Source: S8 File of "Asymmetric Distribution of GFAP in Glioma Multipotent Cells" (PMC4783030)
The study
The authors use mGb4, a clonal multipotent cell line derived from a human glioblastoma, to study how the intermediate filament protein GFAP is distributed when cells divide. They use immunofluorescence on fixed cells and live imaging of cells expressing GFAP fused to EGFP.

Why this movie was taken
It is the control for the GFAP-EGFP movies. Live mGb4 cells, grown on poly-D-lysine/laminin-coated glass, were co-transfected with a plasmid for EGFP alone, not fused to GFAP (green), and with H2B-mCherry, which marks the nuclei/chromatin (red-orange). Time-lapse confocal microscopy, 40x oil objective, 37°C, 5% CO2, about 48 h after transfection. Each frame is a projection of z-planes 0.5–1 µm apart. Single panel. A clock is printed at lower left; it reads 0d00:10:16.156 in the last frame, and is overprinted and not clearly legible in the first. Frame interval not stated. Scale bar 10 µm.

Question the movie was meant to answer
How is unfused EGFP distributed in a cell as it divides?

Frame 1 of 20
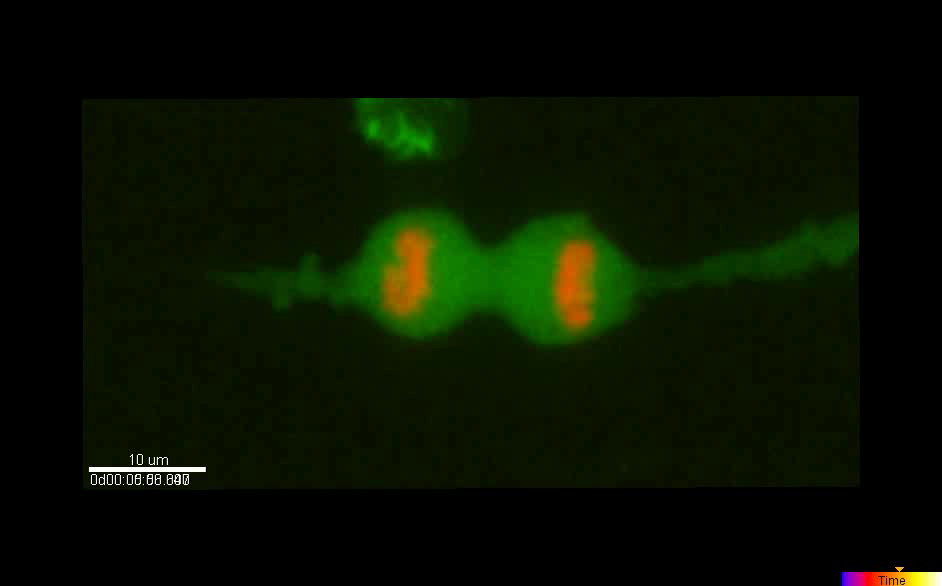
This mGb4 glioblastoma cell is splitting in two, and it carries unfused EGFP as a freely diffusing cytoplasmic tracer while H2B-mCherry marks its chromatin. In a normal division the spindle pulls the sister chromatids apart. RhoA signalling at the midzone then builds an actomyosin ring that pinches the cell between the two sets. GFAP, by contrast, forms filaments that must be disassembled or partitioned, so a GFAP-EGFP cell could divide its signal unevenly. EGFP alone, about 27 kDa and with no known binding partner here, should simply follow accessible cytoplasmic volume. The control tests whether any asymmetry comes from GFAP or from the tag and the cell's shape.

The cell is in late anaphase or early telophase. This is probably not where the recording begins: the time marker stands past the middle of its bar, and the overprinted clock includes a reading near 5:57. Its two chromatin masses are still compact bars, about 14 µm apart, and the furrow has narrowed the middle to roughly half the width of each daughter. EGFP is smooth and similar in both halves and continues through the neck, so the cytoplasm is probably still shared. It also fills the thin processes at both poles, which the cell has kept despite rounding. The textured EGFP in the neighbouring cell shows that its distribution is not uniform in every cell; the cause is unclear.

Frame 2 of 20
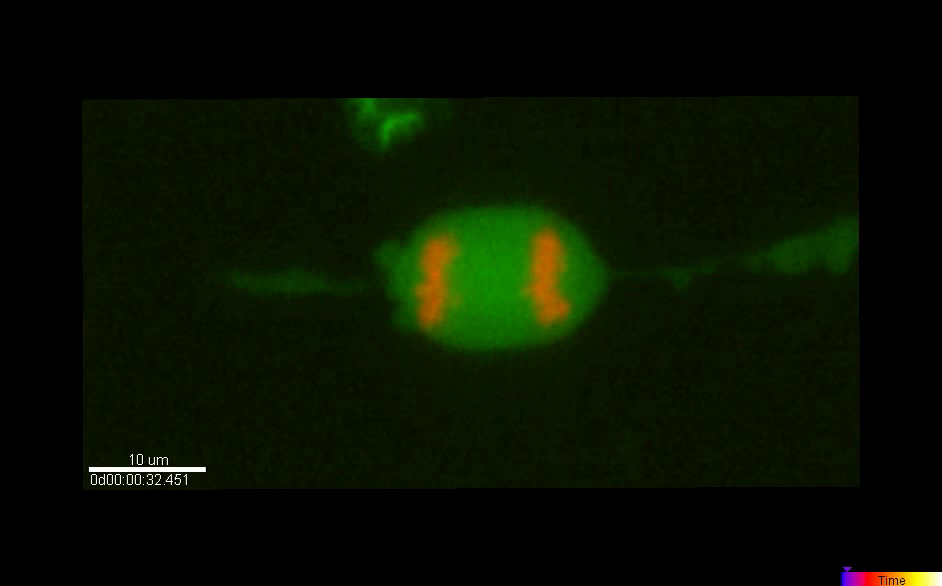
The cell is in mid-to-late anaphase, before furrow ingression: the H2B-mCherry-marked sister chromatids form two parallel plates about 9.6 µm apart in a smooth oval body with no visible waist. This is not a furrow reopening. The clock reads 32 s and the time bar is at its start, so frame 1 probably shows a later moment placed first, and should not be read as the starting state. Relative to it, the chromatin still has about 4.6 µm to separate and the cell has yet to elongate, probably through midzone microtubule sliding (anaphase B).

EGFP fills the body without filaments or a clear bias to either half. It forms an even plateau between the plates and is dimmer over them and toward the poles, which probably reflects chromatin displacing cytoplasm and the cell thinning at its ends rather than binding to the spindle. Small blebs stand at one pole and contain EGFP, consistent with pressure pushing cytoplasm out where the polar cortex is weak. Both processes persist, joined to the body by very thin stretches.

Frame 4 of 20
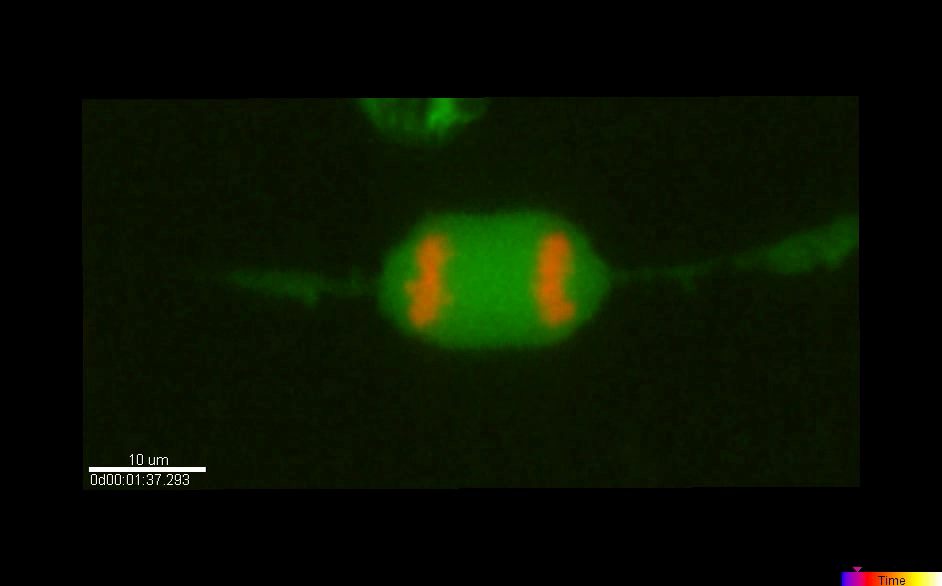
The cell is still separating its sister chromatids, and its equator is beginning to flatten ahead of cytokinesis. In about 65 s the H2B-mCherry plates move from 9.6 to nearly 11 µm apart, about 1 µm/min, and remain compact and parallel. This fits anaphase B, in which midzone microtubules slide apart and cortical motors may pull on the poles; neither is labelled here. The cell's flanks have changed from convex to nearly straight, with at most a faint dip on one side, probably because RhoA-driven actomyosin is gathering and stiffening the cortex there. No true furrow has formed.

The blebs at one pole are gone and that end is now smooth and slightly farther out. Their cytoplasm was probably taken back as the cortex reassembled beneath the membrane, with the pole relaxing outward.

EGFP remains diffuse, without filaments or a clear bias to either half, and is still strongest between the plates, as expected of a soluble tracer in the thickest, chromatin-free part of the cell.

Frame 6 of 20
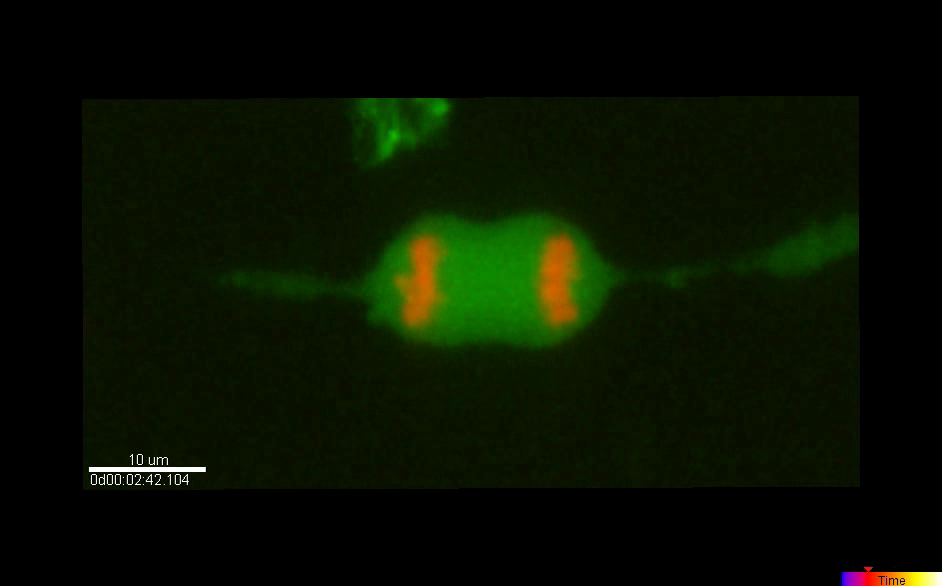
The cell has begun cytokinesis: its equatorial cortex is now contracting into a true furrow midway between the chromatin plates. The equator has narrowed from roughly 11.5 to 10.5 µm in 65 s, with a clear notch on one flank and a shallower one opposite. Unequal ingression like this is common in other animal cells, and probably means the actomyosin ring formed or tightened sooner on one side.

The H2B-mCherry plates keep separating at about 1 µm/min, now nearly 12 µm apart. The poles move outward too, so the plates come no closer to them. This supports anaphase B with whole-cell elongation. One pole has tapered toward its process and carries a small new bump, probably cytoplasm displaced by equatorial squeezing into softer polar cortex.

EGFP stays smooth, similar in both halves and continuous through the waist, so early furrowing does not exclude or trap it. The neighbour's strand-like EGFP probably reflects ruffles or folds rather than filament binding.

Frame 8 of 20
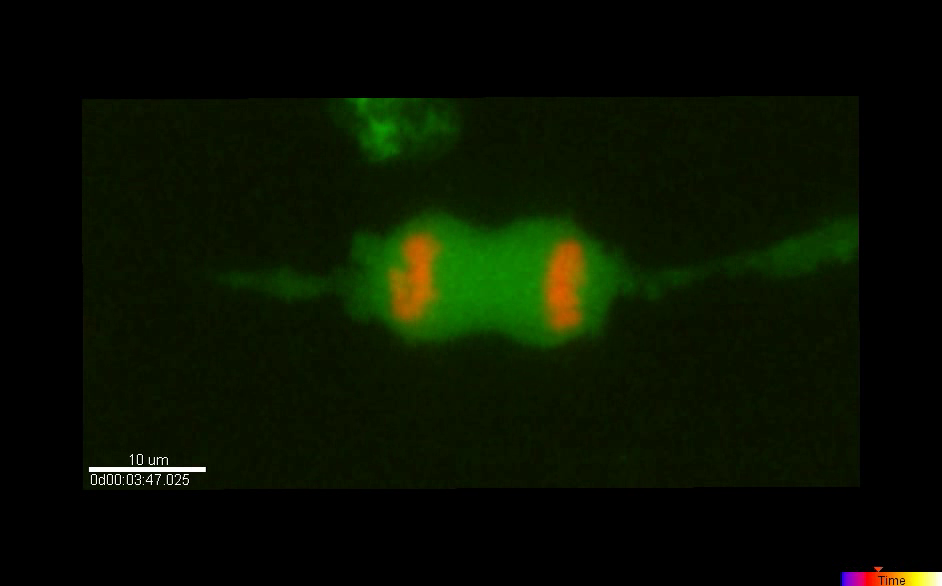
The cell is tightening its furrow while both poles bleb, probably because equatorial contraction is driving cytoplasm against softer polar cortex. In 65 s the waist narrows from about 10 to 8.6 µm. The flank that lagged earlier has moved in more, so the furrow is now even and the actomyosin ring probably pulls around most of the equator. Broad, dim lobes swell at one pole, with smaller bumps at the other. In dividing MDCK cells, relaxing actomyosin at one pole raises a large bleb there and can set the cell's shape oscillating (PMC8654997). This cell shows blebs without such rocking, so they may vent pressure safely; that role is a guess.

The H2B-mCherry plates are now nearly 13 µm apart, still separating at roughly 1 µm/min, so anaphase B overlaps with ingression. They remain compact.

EGFP enters the blebs, dimmer there probably because they are thin, and stays even across the waist and both halves. The neighbour's strands have become patches within a minute, favouring mobile surface folds over stable filaments.

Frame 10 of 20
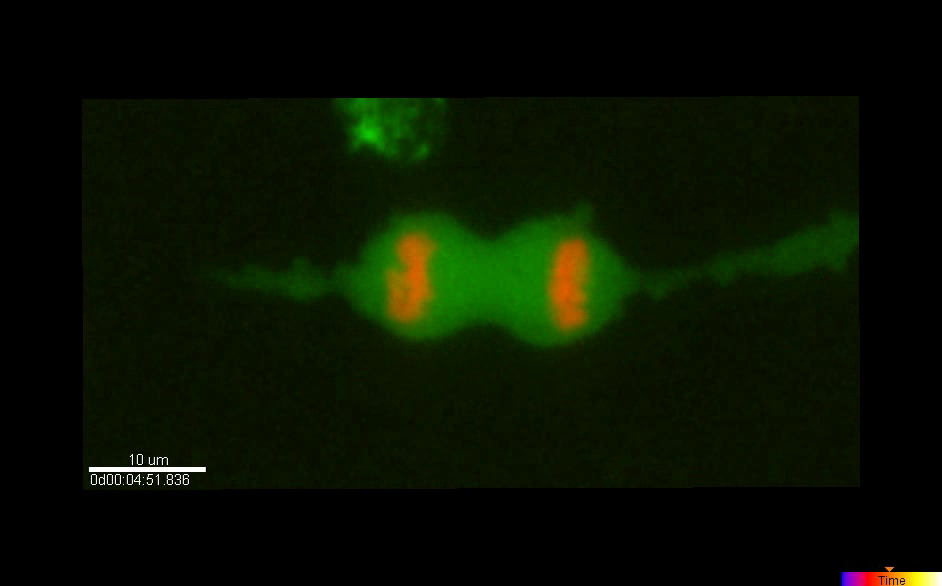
The cell's furrow keeps constricting at a steady rate while its chromosome separation slows, so cytokinesis is overtaking anaphase B. In 65 s the waist narrows from about 8.6 to 7.1 µm, the same 1.5 µm step as in the previous interval. The actomyosin ring has probably settled into sustained contraction, now with ingression from both flanks. The H2B-mCherry masses gain only about 0.7 µm, against about 1.1 µm before, to nearly 13.5 µm apart, perhaps because midzone sliding is nearing its limit. They stay compact, with no visible decondensation.

The broad lobes at one pole have been withdrawn, leaving a smooth cone toward its process, while a single small bleb stands on the shoulder of the other daughter. Blebs are thus transient while constriction continues, suggesting that the polar cortex repairs itself within about a minute.

EGFP remains smooth, continuous through the waist and similar in both daughters, neither concentrating at the furrow nor forming filaments. This is what a soluble tracer should do while the cytoplasm is shared.

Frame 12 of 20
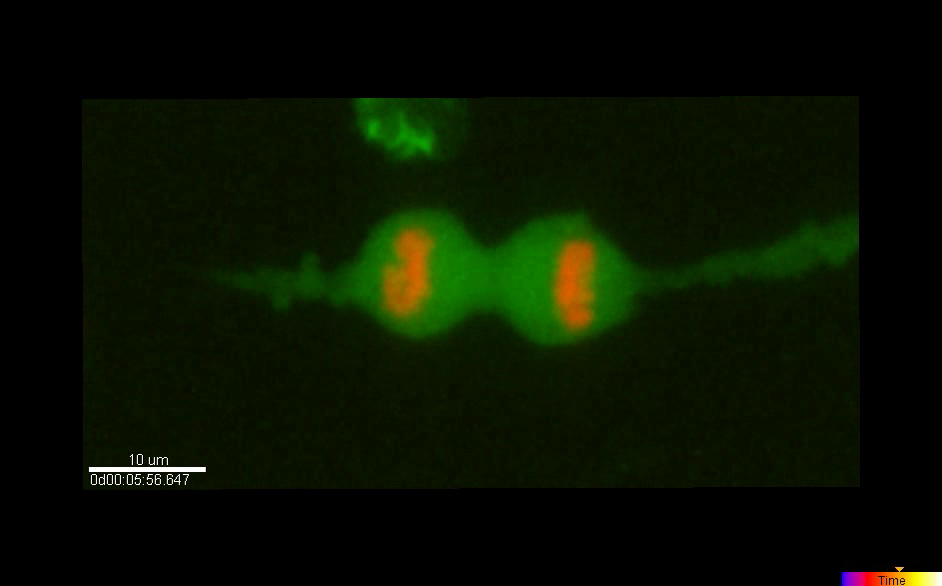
The cell is closing its furrow at a nearly steady pace while its chromosomes approach their final separation. In 65 s the waist narrows from about 7.2 to 5.5 µm, roughly half the daughters' width, so the actomyosin ring is probably holding its contraction rate. The H2B-mCherry masses gain only about 0.6 µm, to just over 14 µm apart, and remain compact. This geometry closely matches frame 1, supporting the view that it was a later moment placed first.

The daughters are rounding up, probably because cytoplasm squeezed from the waist moves into them. One daughter has drawn its shoulder bleb back to a small corner, while new knobs stand on the process of the other.

EGFP is still continuous through the neck and similar in both daughters, but is now slightly weaker in the neck than beside it. The former equatorial maximum has therefore gone as the waist thins, supporting cell thickness rather than midzone binding as its cause.

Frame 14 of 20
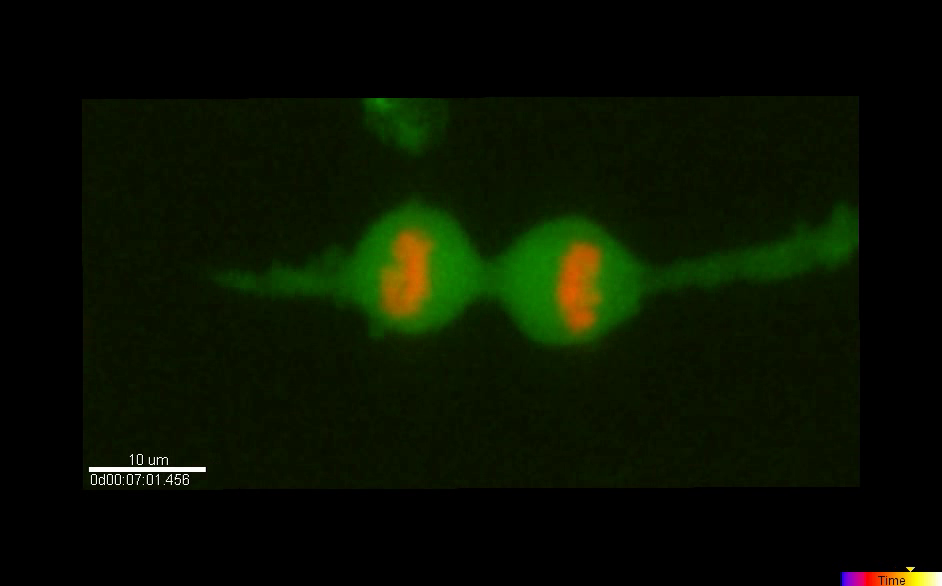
The cell is drawing its furrow in faster as it nears the end of ingression, with the actomyosin ring pulling the broad waist down to a short neck between two nearly spherical daughters. In 65 s the neck narrows from about 5.5 to 3.2 µm, a step of more than 2 µm against about 1.5 µm in each of the intervals just before. The contractile machinery therefore has not stalled, although midzone microtubules must be increasingly crowded inside. A thin, lasting intercellular bridge has not yet formed.

The H2B-mCherry masses gain only about 0.4 µm, to nearly 15 µm apart, so anaphase B is slowing further. One mass is slightly bowed, hollow toward its pole, but both remain compact with no clear sign of nuclear swelling.

One daughter has lost its shoulder corner, while the other has raised small new bumps on its flanks, so polar cortex is still being remodelled.

EGFP grows dimmer in the neck as it thins but still spans it, and stays smooth and similar in both daughters. This supports partitioning by volume; continuity alone does not show how freely EGFP still exchanges.

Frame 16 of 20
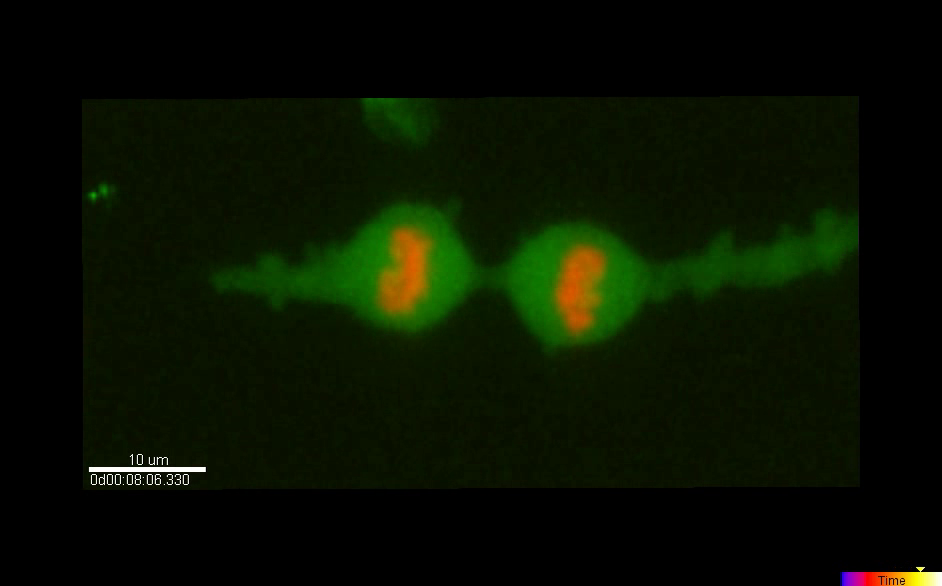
The cell has largely completed furrow ingression, and its neck is becoming an intercellular bridge. In 65 s it narrows from about 3.2 µm to 2 µm and lengthens to roughly 3 µm. Closure now looks slower, probably because the actomyosin ring is compressing the bundled midzone microtubules; neither is labelled.

The H2B-mCherry masses gain only 0.2 to 0.3 µm, to almost 15 µm apart, so anaphase B has slowed to a creep. Both are now bowed, hollow toward their poles, but still compact, with no clear nuclear swelling.

Knobs now stud both processes, which have filled out along their length: their EGFP rises by about half in this interval while the rounded bodies lose a few per cent. Cytoplasm is probably flowing into them as the polar cortex softens. In dividing human radial glia, retained fibres likewise thin to varicose threads and thicken again after cytokinesis (PMC5290330). The previous flank bumps have gone, while small new protrusions stand on both daughters.

EGFP is fainter in the bridge but still spans it, and remains smooth and similar in both daughters. It neither accumulates in the bridge nor favours one daughter, as volume-based partitioning predicts.

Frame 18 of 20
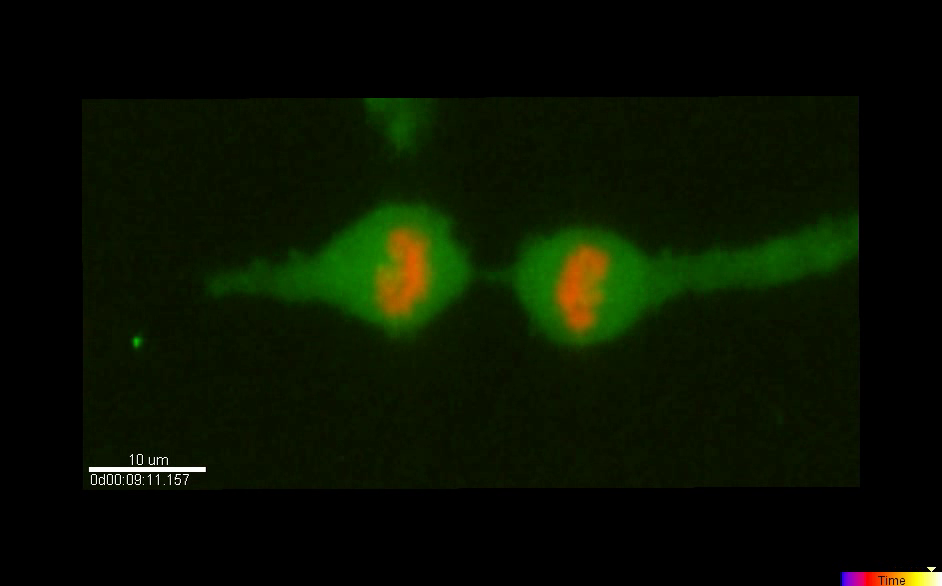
The daughters are now joined only by a thin intercellular bridge, as constriction nears its end. In 65 s the bridge thins from about 2 to a little over 1 µm and lengthens from roughly 3 to 4 µm, a smaller loss of width than during active ingression. The ring is probably packing midzone microtubules into a midbody, but neither is labelled, and there is no sign of abscission.

The H2B-mCherry masses creep about 0.3 µm farther apart, to just over 15 µm, compact and still bowed. The bridge therefore lengthens mainly because the daughters' facing sides withdraw and round off, with only a small part from chromosome separation.

Both daughters taper more broadly into their processes, which have lost most of their knobs, though one daughter still carries small protrusions on the side facing the bridge. The cells may be starting to respread along the processes they kept, but some cortex is still active.

EGFP is very faint in the bridge, as its thinness predicts, but remains smooth and similar in both bodies. Exchange is probably now restricted, yet no marked asymmetry has appeared.

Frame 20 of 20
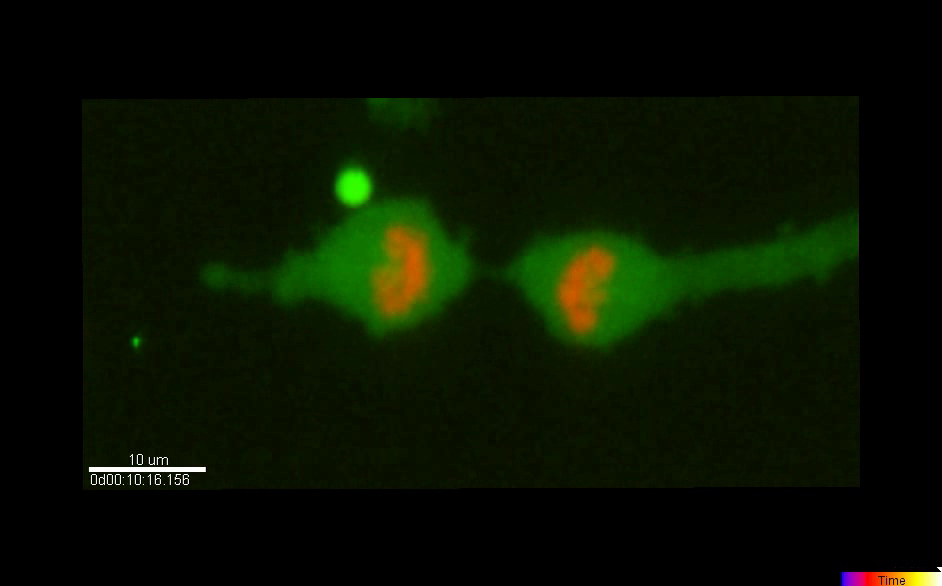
The daughters remain in late cytokinesis, still linked by a faint but continuous bridge. Its EGFP is about a fifth as bright as the bodies and only slightly dimmer than a minute ago, so the strand has not visibly broken, though the movie cannot show whether EGFP still passes through it. One daughter now draws out into a cone toward the bridge, perhaps as its cortex relaxes or the bridge pulls on it.

The H2B-mCherry masses move a further 0.4 µm apart, to about 15.5 µm, and bow more deeply, hollow toward their poles. They stay compact, without clear nuclear expansion. The other daughter's process has become beaded again, and its body has raised small protrusions, so cortical remodelling continues.

A smooth sphere about 3 µm across has appeared beside that daughter. It is far brighter than the cytoplasm and also gives some signal in the H2B-mCherry channel, so it is probably drifting debris or a cell fragment rather than a fresh bleb or partitioned EGFP.

Within the two bodies EGFP stays diffuse and filament-free. The body with the larger process is about 10% dimmer, but its process holds more EGFP, so neither the tag nor the division's geometry has created a marked asymmetry in this cell.

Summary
This mGb4 cell went from anaphase B to late cytokinesis in about 10 minutes, while unfused EGFP followed its cytoplasm. From 0:32 to about 4:00 the H2B-mCherry plates separated at roughly 1 µm/min, from 9.6 to nearly 13 µm, probably through midzone microtubule sliding as the cell elongated. Separation then slowed but never quite stopped, reaching 14.8 µm by 8:06 and 15.5 µm by 10:16.

The furrow was clear at 2:42 with a waist of about 10 µm. It narrowed by a steady 1.5 µm or so per 65 s until 5:57, fastest from 5.5 to 3.2 µm by 7:01, then to a 2 µm bridge by 8:06, probably by actomyosin contraction, which is unlabelled. At 10:16 the bridge was faint but still continuous; abscission was not seen. Polar blebs came and went between views 65 s apart, and the cell kept both processes, which thickened along their length. Chromatin stayed compact throughout. Frame 1 repeats the 5:57 view and is out of order; most other odd frames repeat the view before them, so the movie holds ten distinct moments.

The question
Unfused EGFP stays diffuse in the cytoplasm and is shared at similar intensity between the two daughters. It forms no filaments and does not gather at the furrow or bridge. Frames 2 to 10 show it continuous through the waist, and frames 12 to 20 show it fading there as the neck thins. Early brightness between the plates disappeared with furrowing, which fits cell thickness.

The movie answers clearly for this one cell. Mean EGFP in the two bodies differs by about 4% at 5:57 and 10% at the end, when the slightly dimmer body also has the larger process; body plus visible process are then nearly equal. In one of the study's asymmetric GFAP-EGFP cells, the same comparison gives about a twofold difference in mean intensity. The answer is only partial in general: this is one cell, one process leaves the field, and projections mix concentration with thickness.

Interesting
1. The cell keeps both processes through division. At first they are thin, uneven threads; their EGFP rises about fourfold between 0:32 and 10:16, with the largest step from 7:01 to 8:06. Dividing human radial glia also thin their retained fibres and thicken them after cytokinesis (PMC5290330). Cytoplasm may be squeezed into them, or the daughters may be respreading along retained adhesions. The thickening is clear; its cause is uncertain. Tracking photoactivated EGFP, with an adhesion marker and mild myosin inhibition, could separate these.

2. Polar blebs and knobs recur from 0:32 to the end. They may vent pressure and stabilise the furrow, or just mark weak cortex. Their transience is clear; their function is a guess. In MDCK cells, relaxing actomyosin at both poles speeds furrow ingression (PMC8654997). Imaging F-actin and myosin, then softening or stiffening one pole, would test whether the furrow shifts here.

3. Both chromatin masses become hollow toward their poles. One is slightly bowed from the start, the other joins it by 8:06, and both deepen by 10:16 while slow separation continues. Spindle-pole attachment or nuclear envelope reassembly around the centrosomes could shape them. The bowing is fairly certain; the mechanism is not. Centrosome and lamin markers with brief microtubule depolymerisation would help.

